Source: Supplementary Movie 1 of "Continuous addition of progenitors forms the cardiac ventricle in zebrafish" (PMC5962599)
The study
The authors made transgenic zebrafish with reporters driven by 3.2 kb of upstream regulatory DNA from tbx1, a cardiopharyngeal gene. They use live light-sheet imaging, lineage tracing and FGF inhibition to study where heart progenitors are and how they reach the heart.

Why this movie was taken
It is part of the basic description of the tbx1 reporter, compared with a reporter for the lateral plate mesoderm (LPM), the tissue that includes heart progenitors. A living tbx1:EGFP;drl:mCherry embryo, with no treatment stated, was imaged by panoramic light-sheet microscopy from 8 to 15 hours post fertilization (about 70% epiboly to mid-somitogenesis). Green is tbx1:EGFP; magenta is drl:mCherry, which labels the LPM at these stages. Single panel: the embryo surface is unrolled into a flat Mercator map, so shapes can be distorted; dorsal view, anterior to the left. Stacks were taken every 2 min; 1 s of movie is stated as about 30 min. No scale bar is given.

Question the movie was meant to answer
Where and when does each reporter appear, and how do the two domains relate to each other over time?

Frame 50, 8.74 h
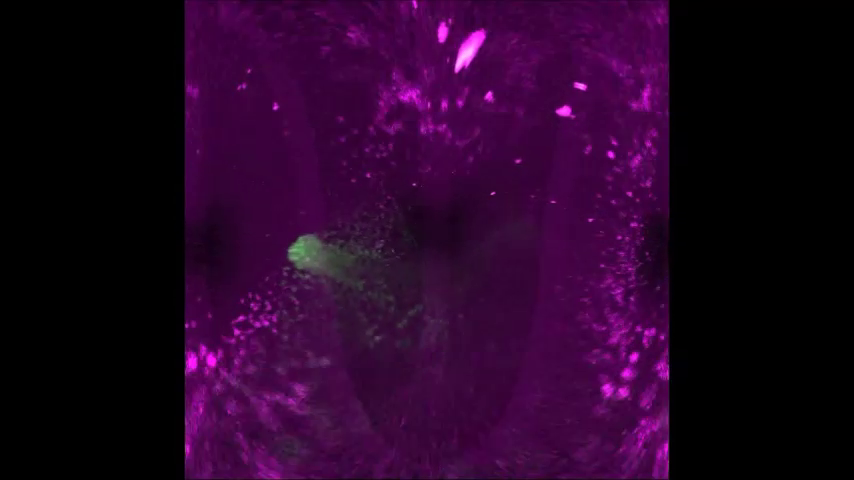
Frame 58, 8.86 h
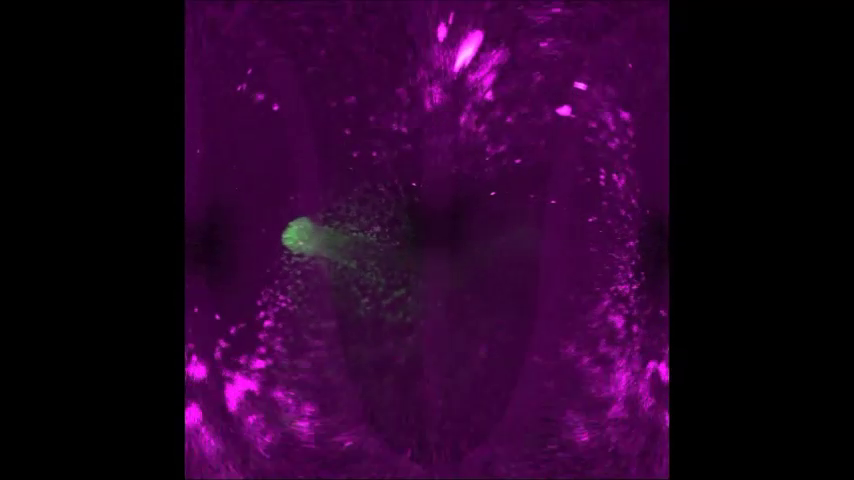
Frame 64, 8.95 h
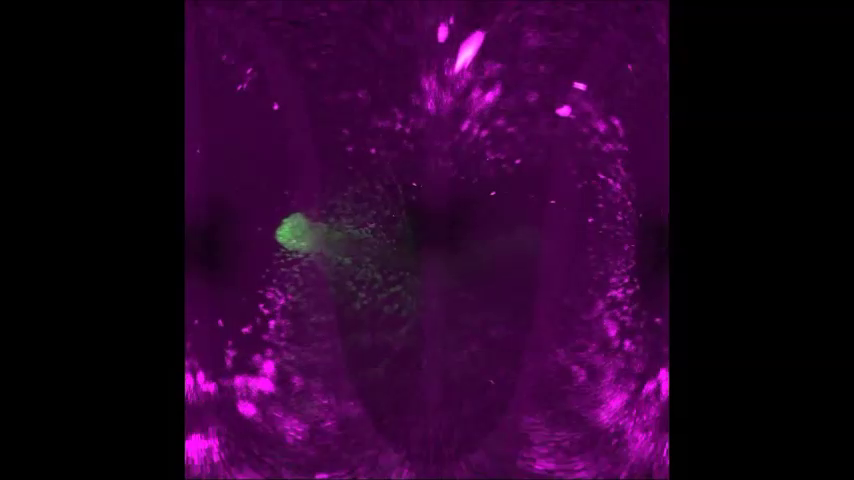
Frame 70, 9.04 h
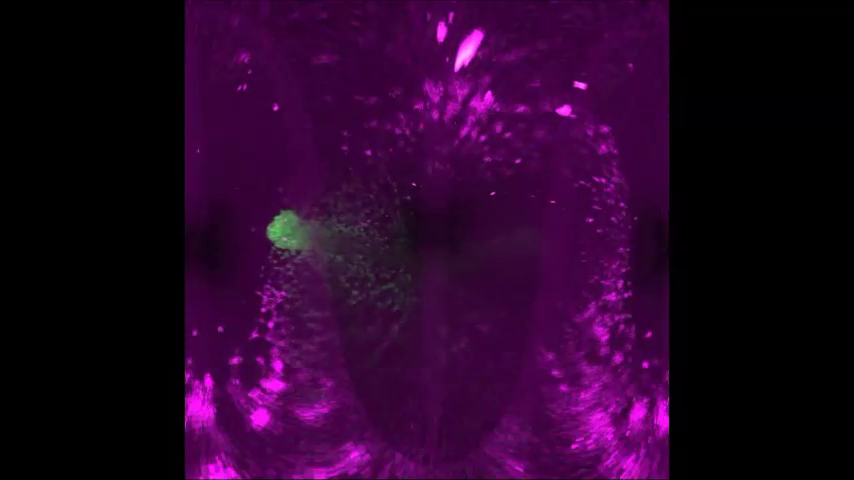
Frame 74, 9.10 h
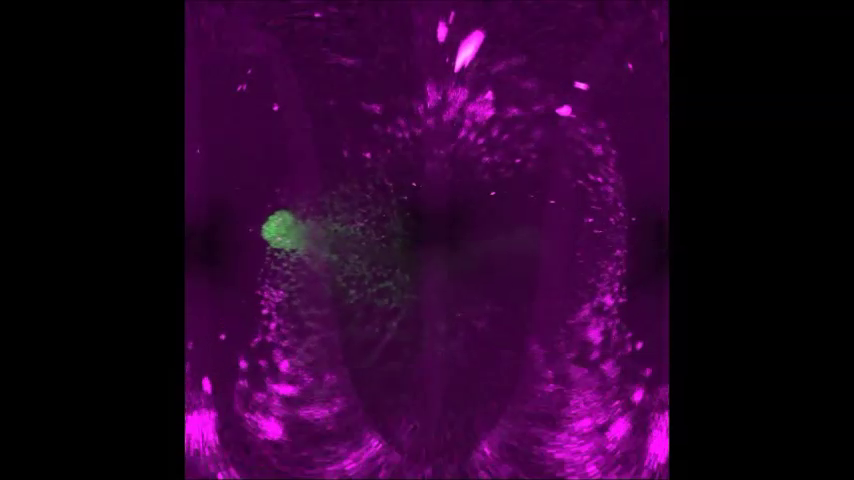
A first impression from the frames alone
The early drl file is graded, and its end nearest the cluster seems to pass into the anterior tbx1 sheet. From about 8.6 to 10.25 h the file is graded: cells farthest from the cluster carry strong drl, while those next to it are paler and carry some of both signals. As the flank converges, the pale end stays in place behind the cap. By 11.1-12 h that position is held by strong tbx1:EGFP cells with a pale drl rim. This continuity of position suggests that part of the eye-level sheet comes from cells that once had drl activity, so the tbx1 and drl territories may start as a gradient along one margin and not as two separate fields. Individual cells were not tracked. Replacement by incoming endoderm, or tbx1 endoderm stacked over drl mesoderm, could look the same.

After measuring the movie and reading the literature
Heart-marker cells grade into the tbx1 head sheet
On one side of one fish embryo, a line of early heart-forming tissue changes gradually from mostly one marker to mostly another, and its end near the head appears to stay in place and brighten into the later tbx1 sheet, which fits what the authors and a follow-up paper already reported.

The decisive tests, single-cell tracks and optical sections, cannot be run on this flattened movie, and one test that could be run went partly against the claim: the opposite flank does not show it.

At late gastrulation a scattered file of drl:mCherry cells runs away from the bright tbx1:EGFP cap, the prechordal plate that becomes hatching gland. The first reader saw a graded file whose pale end seemed to become the tbx1 sheet beside the future eye.

The gradient is real as a ratio of the two colours. The green share of bright spots falls with distance from the cap in all ten sampled frames from 40 to 180, for example rho -0.57 at frame 40 (45 spots) and -0.83 at frame 120 (17 spots). Whether the palest cells carry both reporters is weaker. Colour is stored in coarse blocks, and an upper bound on bleed from the cap explains most red in spots touching it. Spots slightly farther out exceed it around 9.5-10.3 h.

Continuity of position holds from 9.5 to 12 h, for patches on the lower flank. All 11 near patches at 9.5 h stay in the strip behind the cap and gain green, against 12 of 26 medial control patches; but only 5 of the 11 began with red above bleed. Far patches slide posteriorly. Traced backward, 6 of 10 lower sheet patches lie on red above bleed, against 4 of 21 in the posterior tbx1 field and 0 of 12 on the upper flank. Before 9.5 h tracking is unreliable and the link rests on looking.

So on this flank the near end of the file probably contributes to the anterior sheet, though a good part of that sheet shows no drl history. The same-cell switch and the germ layer are untested: a surface map cannot separate tbx1 endoderm stacked on drl mesoderm from single cells expressing both.

The biology is largely known. The source paper marks double-positive cells in this same experiment (Fig. 1g-n), says they condense at the margin of the tbx1 domain, and concludes that part of that domain is ALPM and the medial part possibly endoderm. Its tracing of both drivers labels the heart. The nearest follow-up, PMC6710290, shows drl cells overlapping sox17 endoderm through late gastrulation, then separating into a lateral band, with early drl tracing labelling pharynx and gut. In situ data show a tbx1 strip medial to, and partly overlapping, the tbx20 ALPM strip. What is left is a measured gradient and patch-level continuity on one flank of one embryo; the other opened movies start too late.

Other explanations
1. Stacking: tbx1 endoderm over or under drl mesoderm, different cells at different depths. For: flat 2D map and blocky colour; the authors call the medial tbx1 field possible endoderm. Against: nothing decisive; patches move coherently, but two layers could move together. About 25%.
2. Replacement or separate origin: the sheet comes from tbx1 cells that never had drl. For: upper flank 0/12; 6/11 near patches drl-poor at 9.5 h; lower sheet 4/10 drl-poor. Against: 11/11 near patches keep place and brighten, which argues against incoming cells but not against drl-negative residents. About 11%.
3. Display artefact: EGFP bleed, chroma blocks or gain change. For: the bleed bound explains most red in the nearest spots. Against: the far end is truly red, and background and debris stay stable from frame 100 to 400 (R 59-62 and 232-243); the medial control does not gain green. About 4% for the whole pattern, but it undermines 'both signals' beside the cap.

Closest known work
PMC5962599 (source; opened): same embryo type and overlap; does not quantify the gradient or track the near end. Nearest other paper, PMC6710290 (opened): panoramic SPIM of sox17:EGFP;drl:mCherry (n=5) shows double-positive cells through late gastrulation, then a lateral drl band separate from medial endoderm; drl:creERT2 at shield traces pharynx/gut epithelium, less in pharynx than caudal gut, and loses it later. Same shared-then-separate idea, with sox17 instead of tbx1. PMC6612195 (opened): three-colour in situ at 3 ss shows a tbx1 strip medial to, partly overlapping, the tbx20 ALPM strip; fixed, no history. PMC4947171 (listing only): background. Left as new: the measured colour-ratio gradient and patch-level continuity on one flank of one embryo.

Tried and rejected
High-pass red-green correlation as a co-expression test: confounded by chroma blocks. Dense profile of all pixels by distance: mixes file with medial tissue, replaced by spots. First backward count with uncorrected red, 7/8 lower and 2/8 upper: replaced by the bleed-corrected count, 6/10 and 0/12. Flow back to frame 60: not trusted. Spot statistics at frames 208 and 266: too few spots. Movie 3 as a repeat: starts too late. Checks gave no data (two script errors, one empty output).

